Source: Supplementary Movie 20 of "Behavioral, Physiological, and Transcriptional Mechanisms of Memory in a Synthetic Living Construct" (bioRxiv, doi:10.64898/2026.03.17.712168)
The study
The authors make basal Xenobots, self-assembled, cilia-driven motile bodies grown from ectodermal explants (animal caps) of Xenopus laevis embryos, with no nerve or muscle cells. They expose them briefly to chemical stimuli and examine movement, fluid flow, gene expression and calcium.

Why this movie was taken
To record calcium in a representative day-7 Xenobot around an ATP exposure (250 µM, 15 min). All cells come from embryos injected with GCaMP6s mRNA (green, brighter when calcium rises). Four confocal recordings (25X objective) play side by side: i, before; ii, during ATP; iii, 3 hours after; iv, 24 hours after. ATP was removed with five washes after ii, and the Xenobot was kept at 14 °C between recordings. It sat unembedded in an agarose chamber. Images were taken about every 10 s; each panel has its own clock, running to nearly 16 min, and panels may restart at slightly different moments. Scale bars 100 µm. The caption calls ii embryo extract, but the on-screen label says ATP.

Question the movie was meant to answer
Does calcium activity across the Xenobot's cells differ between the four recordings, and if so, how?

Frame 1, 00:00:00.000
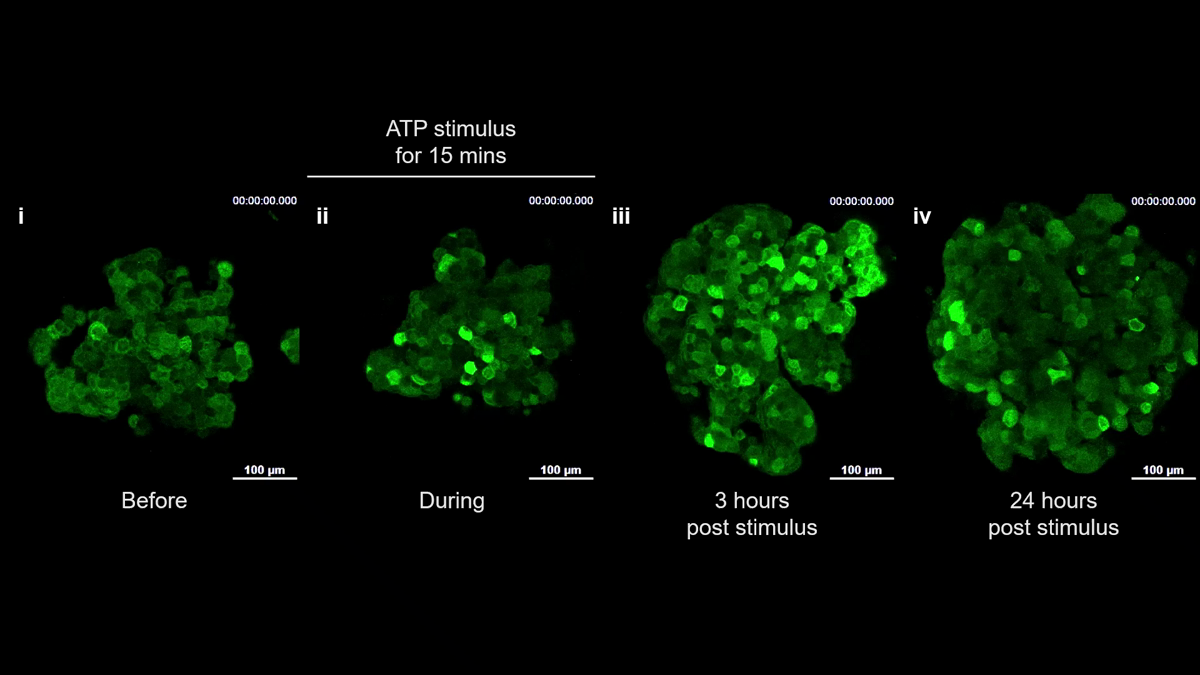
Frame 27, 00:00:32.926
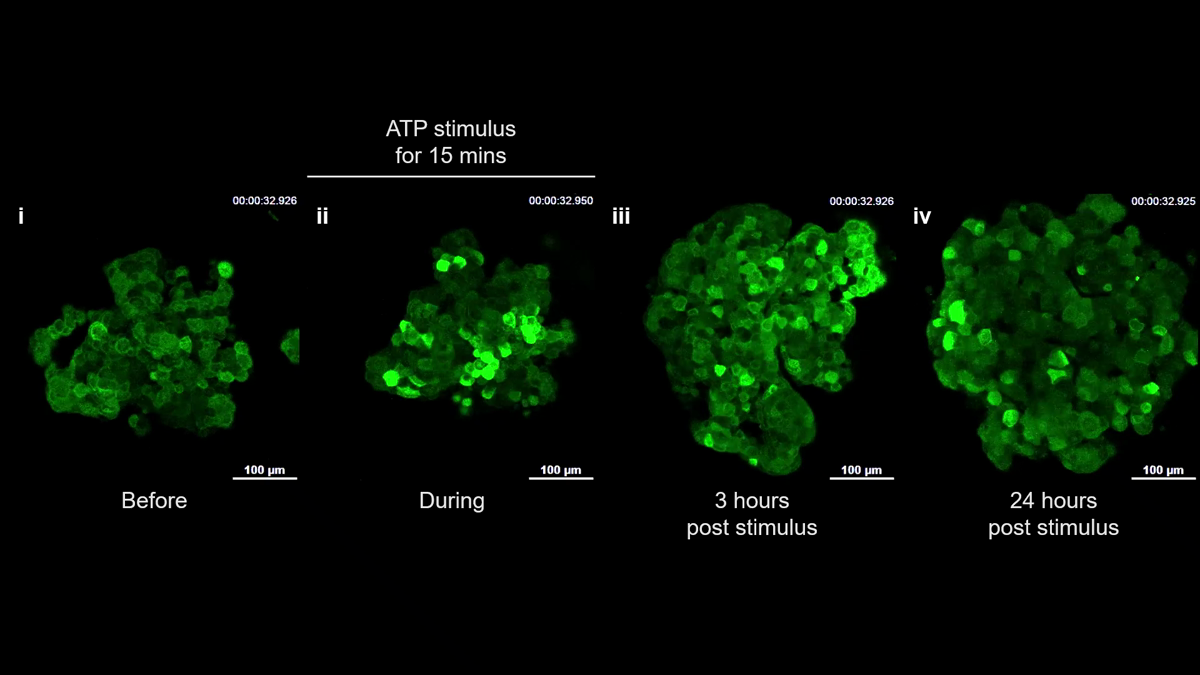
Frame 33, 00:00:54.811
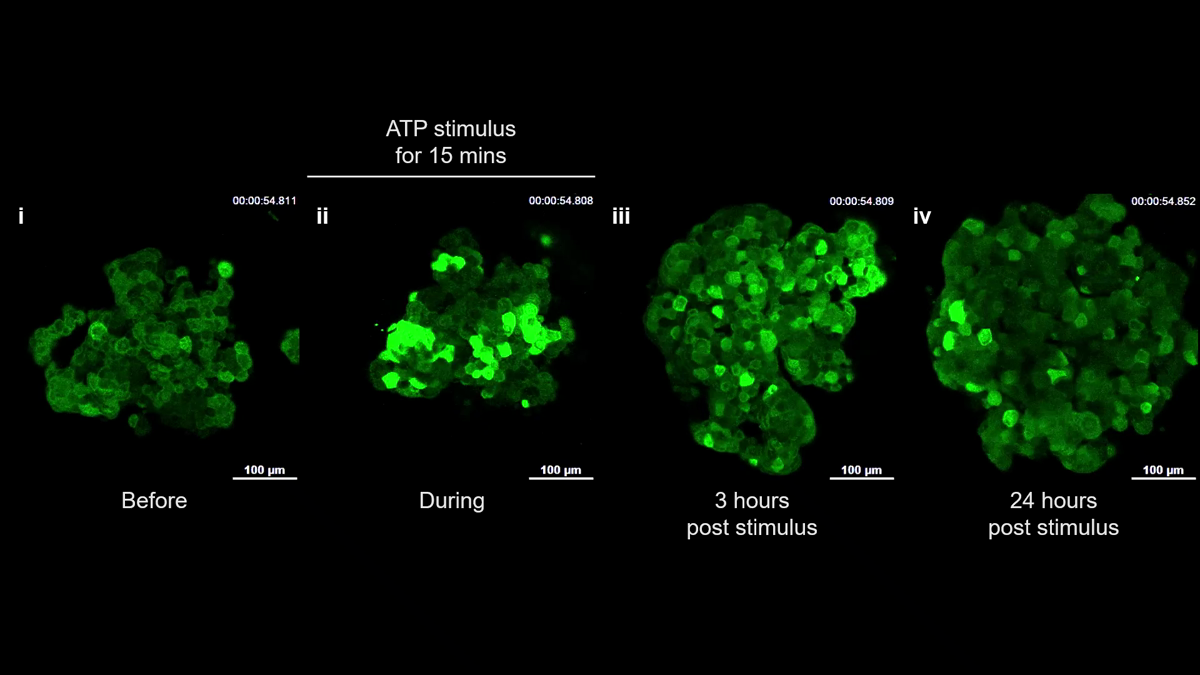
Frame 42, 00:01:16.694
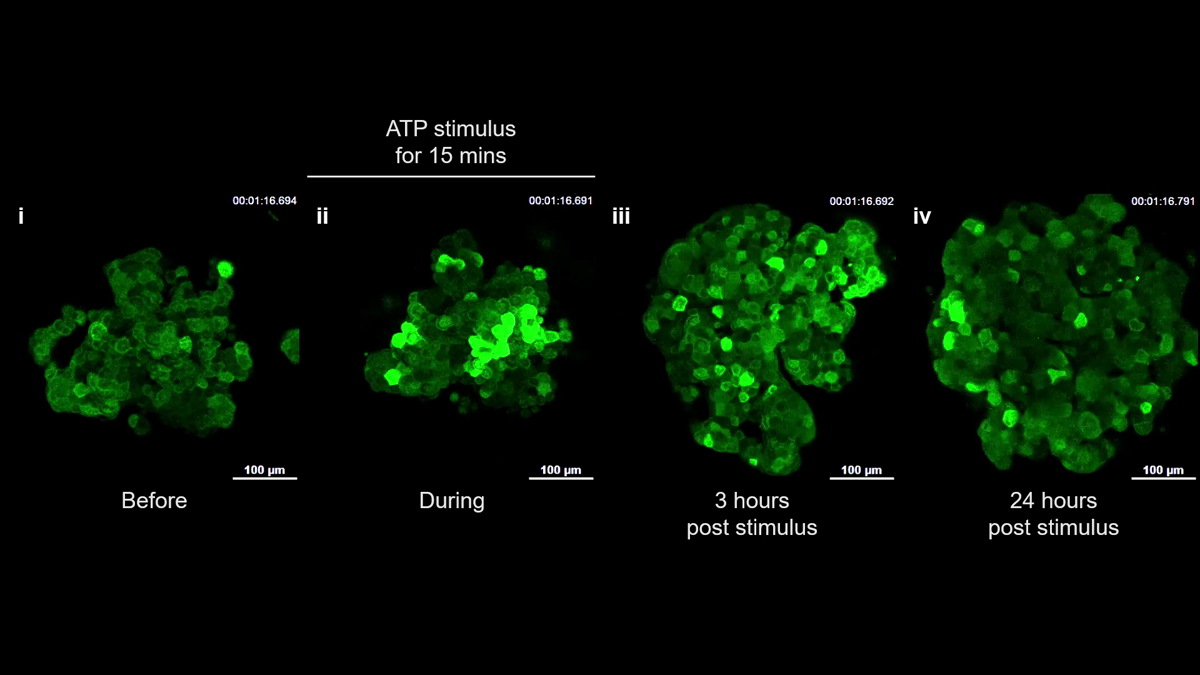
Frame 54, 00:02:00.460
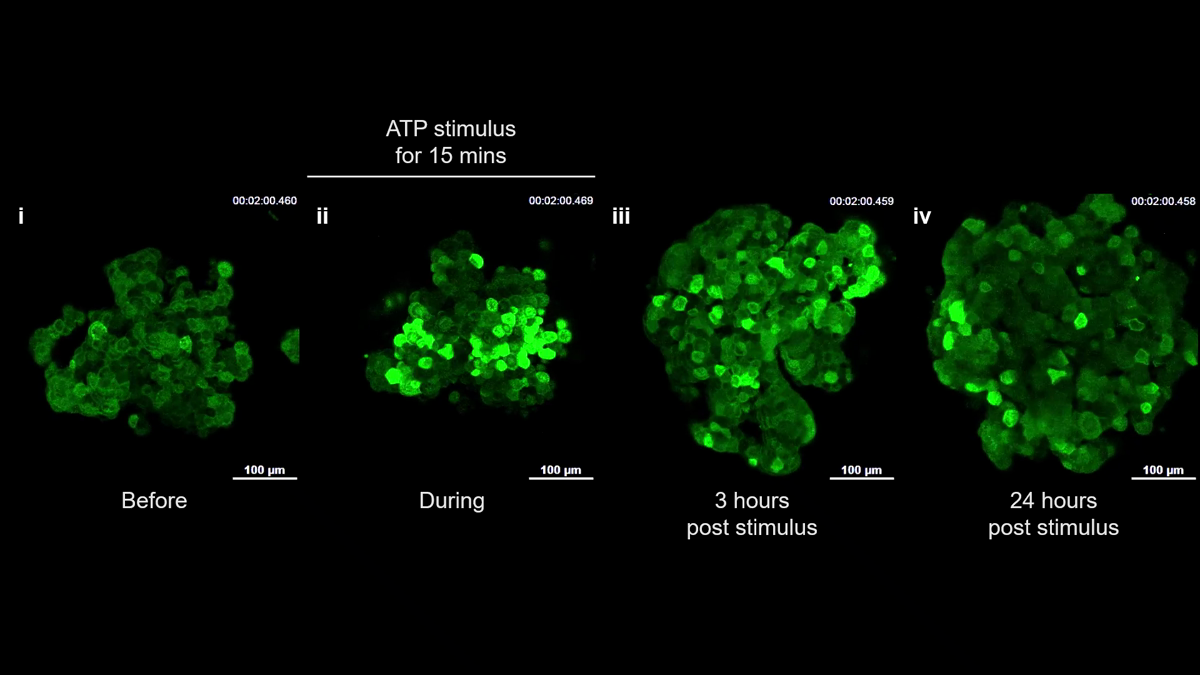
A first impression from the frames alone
The ATP response has two stages: scattered patches that partly fade, then a much larger recruitment about two minutes in. Frames: scattered cells are bright at 0:00 and separate flank patches grow to 0:55. The upper flank patch then largely breaks up by 1:17. It becomes active again by 2:00, and only then do two flank foci merge (2:22) and the response cross the centre into the lobe (2:44–3:17). A simple dose-and-desensitize response to bath ATP would not predict this delay or the regrowth. Inference: the first stage could be direct P2 activation of sensitive cells. The second could be a threshold event, such as regenerative ATP release, shared IP3, or delayed ATP access to deeper or less exposed cells. A focal shift overlaps the second stage, so its apparent size is not all calcium.

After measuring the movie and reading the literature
Xenobot's ATP calcium response comes in two bursts
In the one Xenobot filmed during ATP exposure (1 of 1), calcium first rises in separate patches, nearly stops spreading for a short time, and then reaches 117 of the 166 still-quiet small regions; the cause is untested, and a sudden movement of the body or focal plane during the first burst means uneven ATP addition could explain it.

What the claim needs and lacks: a second ATP recording, a known moment of ATP arrival, motion-corrected cell tracks and a blocker. The first, second and fourth do not exist in this material, and I did not run the tracks. The only other stimulus recording, embryo extract in a different Xenobot, shows one burst (0 of 1 repeats). The cause is therefore untested.

What is seen, in 1 of 1 ATP recordings: calcium rises in two bursts. Of 330 small tiles, 164 activate in the first burst and 262 in the second; 117 belong only to the second. New activations fall to 4 and 3 per 11-second step at 1:49-2:00 and then jump to 23, 29 and 32. Tiles quiet for two minutes go from 54 to 140 grey levels in about 33 seconds. The 'before' panel never has more than 5 steep rises per step in 402 tiles.

Several measurements narrow the original description. Body-wide, the interval is a plateau with a slight dip. Only 81 of 164 early tiles fade; 64 of the 81 regrow. The bright upper-left patch persists through the pause and then declines. Some tissue is already bright at clock zero, so ATP may have arrived earlier.

The plane is unstable in both bursts. The abrupt jump lies in the first, at 44-66 s: quiet-tissue structure correlation drops to 0.51-0.66, with no counterpart in the other three panels. During the second burst, quiet-tissue correlation is 0.84-0.91 and motion is small, so most of the brightening is probably calcium. Yet the lower-left lobe falls to 0.78, the silhouette grows about 9%, and a cell loop comes into view, so plane drift contributes.

I favour staggered ATP delivery to a lobed body with unequal cells, about 45%. Stimulus was applied from above during imaging; that the jump is pipetting or mixing is inference. Against it, spatial order is weak (R2 0.14-0.23), the second burst comes over a minute after the jump, and the extract recording has no pause. Collective recruitment gets about 20%: active neighbours raise the chance of ignition (57/200 against 27/202), but 27 of 84 onsets have none, and one cell can span neighbouring tiles.

Figure 6 and the passages read report no timing. The nearest opened paper, PMC12516192, describes ATP acting on Xenopus ectoderm through P2Y2 and cites ATP-triggered calcium influx. What remains new is the two-burst timing, in one Xenobot only. Dye-traced perfusion with volumetric, unsaturated imaging would decide whether it merits apyrase or suramin.

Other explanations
1) Regenerative recruitment (ATP-evoked ATP release or coupling), about 20%. FOR: in 17 of 17 steps tiles with an active neighbour were likelier to light up; at 2:11-2:33 together 57 of 200 against 27 of 202. AGAINST: 27 of those 84 onsets (32%) had no active neighbour; tiles are about one cell wide or less, so neighbours can belong to one cell; any clustered ATP arrival gives the same statistic; first-burst foci stayed bright without spreading through the pause. The fitted spread of about 7-11 um/s rests on poor fits and a scale read by eye (65 px per 100 um; automatic bar detection returned nothing). Untested: no blocker.
2) Intrinsic differences or a second oscillation, about 15%. FOR: 145 of 262 second-burst tiles were active before. AGAINST: 117 had been quiet, and most begin within three steps. Untested.
3) First burst partly a mechanical response to the 44-66 s disturbance, about 10%. FOR: the left-flank flash coincides. AGAINST: recruitment is under way from 11 s. Untested.
4) Plane change makes much of the second burst, about 10%. FOR: 9% silhouette growth, the left loop appearing, lower-left correlation of 0.78. AGAINST: small displacement, and quiet-pixel structure stays at 0.84-0.91. A single-plane movie without a reference dye cannot exclude a share.

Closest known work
Nearest opened: PMC12516192 (passages). Same: extracellular ATP acting on Xenopus embryonic ectoderm; P2Y2 drives contraction, and it cites Kim et al. 2014 for ATP-triggered calcium influx. Kim et al. itself was not found or opened. Differs: contraction measured, no two calcium bursts in passages read. Left as new: only the two-burst timing, in one Xenobot.
PMC10918254 (passages): undamped wound-induced multicellular calcium waves in Xenopus embryos; a wound, not bath ATP.
PMC3444318 (passages): ATP-evoked ATP release in mouse olfactory epithelium; mechanism for rival 1, not a delayed calcium burst.
PMC2857883 (part): wound-triggered calcium waves dependent on extracellular ATP in epithelial lines; about 20% of cells oscillate after bath ATP.
PMC6834637 (passages): urothelial calcium responses to ATP.
Abstract only in search results: PMC6834299 and PMC10286661, biphasic calcium responses to ATP in macrophages and Arabidopsis roots.

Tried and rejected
Dropped or repeated frames: clocks viewed are about 10.94 s apart and repeats were removed. Second burst as pure plane shift: not supported, but a share is not excluded. Structure correlation is itself somewhat sensitive to brightness: in Movie 19 it falls to 0.88 during its rapid rise, so the quiet-pixel values and displacements matter more than the whole-panel ones. Clean travelling front: weak fits; the shuffle (30 runs, maximum R2 0.06) ignores spatial clustering and is too lenient. Matching panel ii to the 'before' plane: inconclusive. Straight-edged patches at 1:06 and in Movie 19 at 0:00 look like compression blocks (inferred). Not run: motion-corrected cell tracks, volumetric correction, any test of cause; no calls remained at the final check.

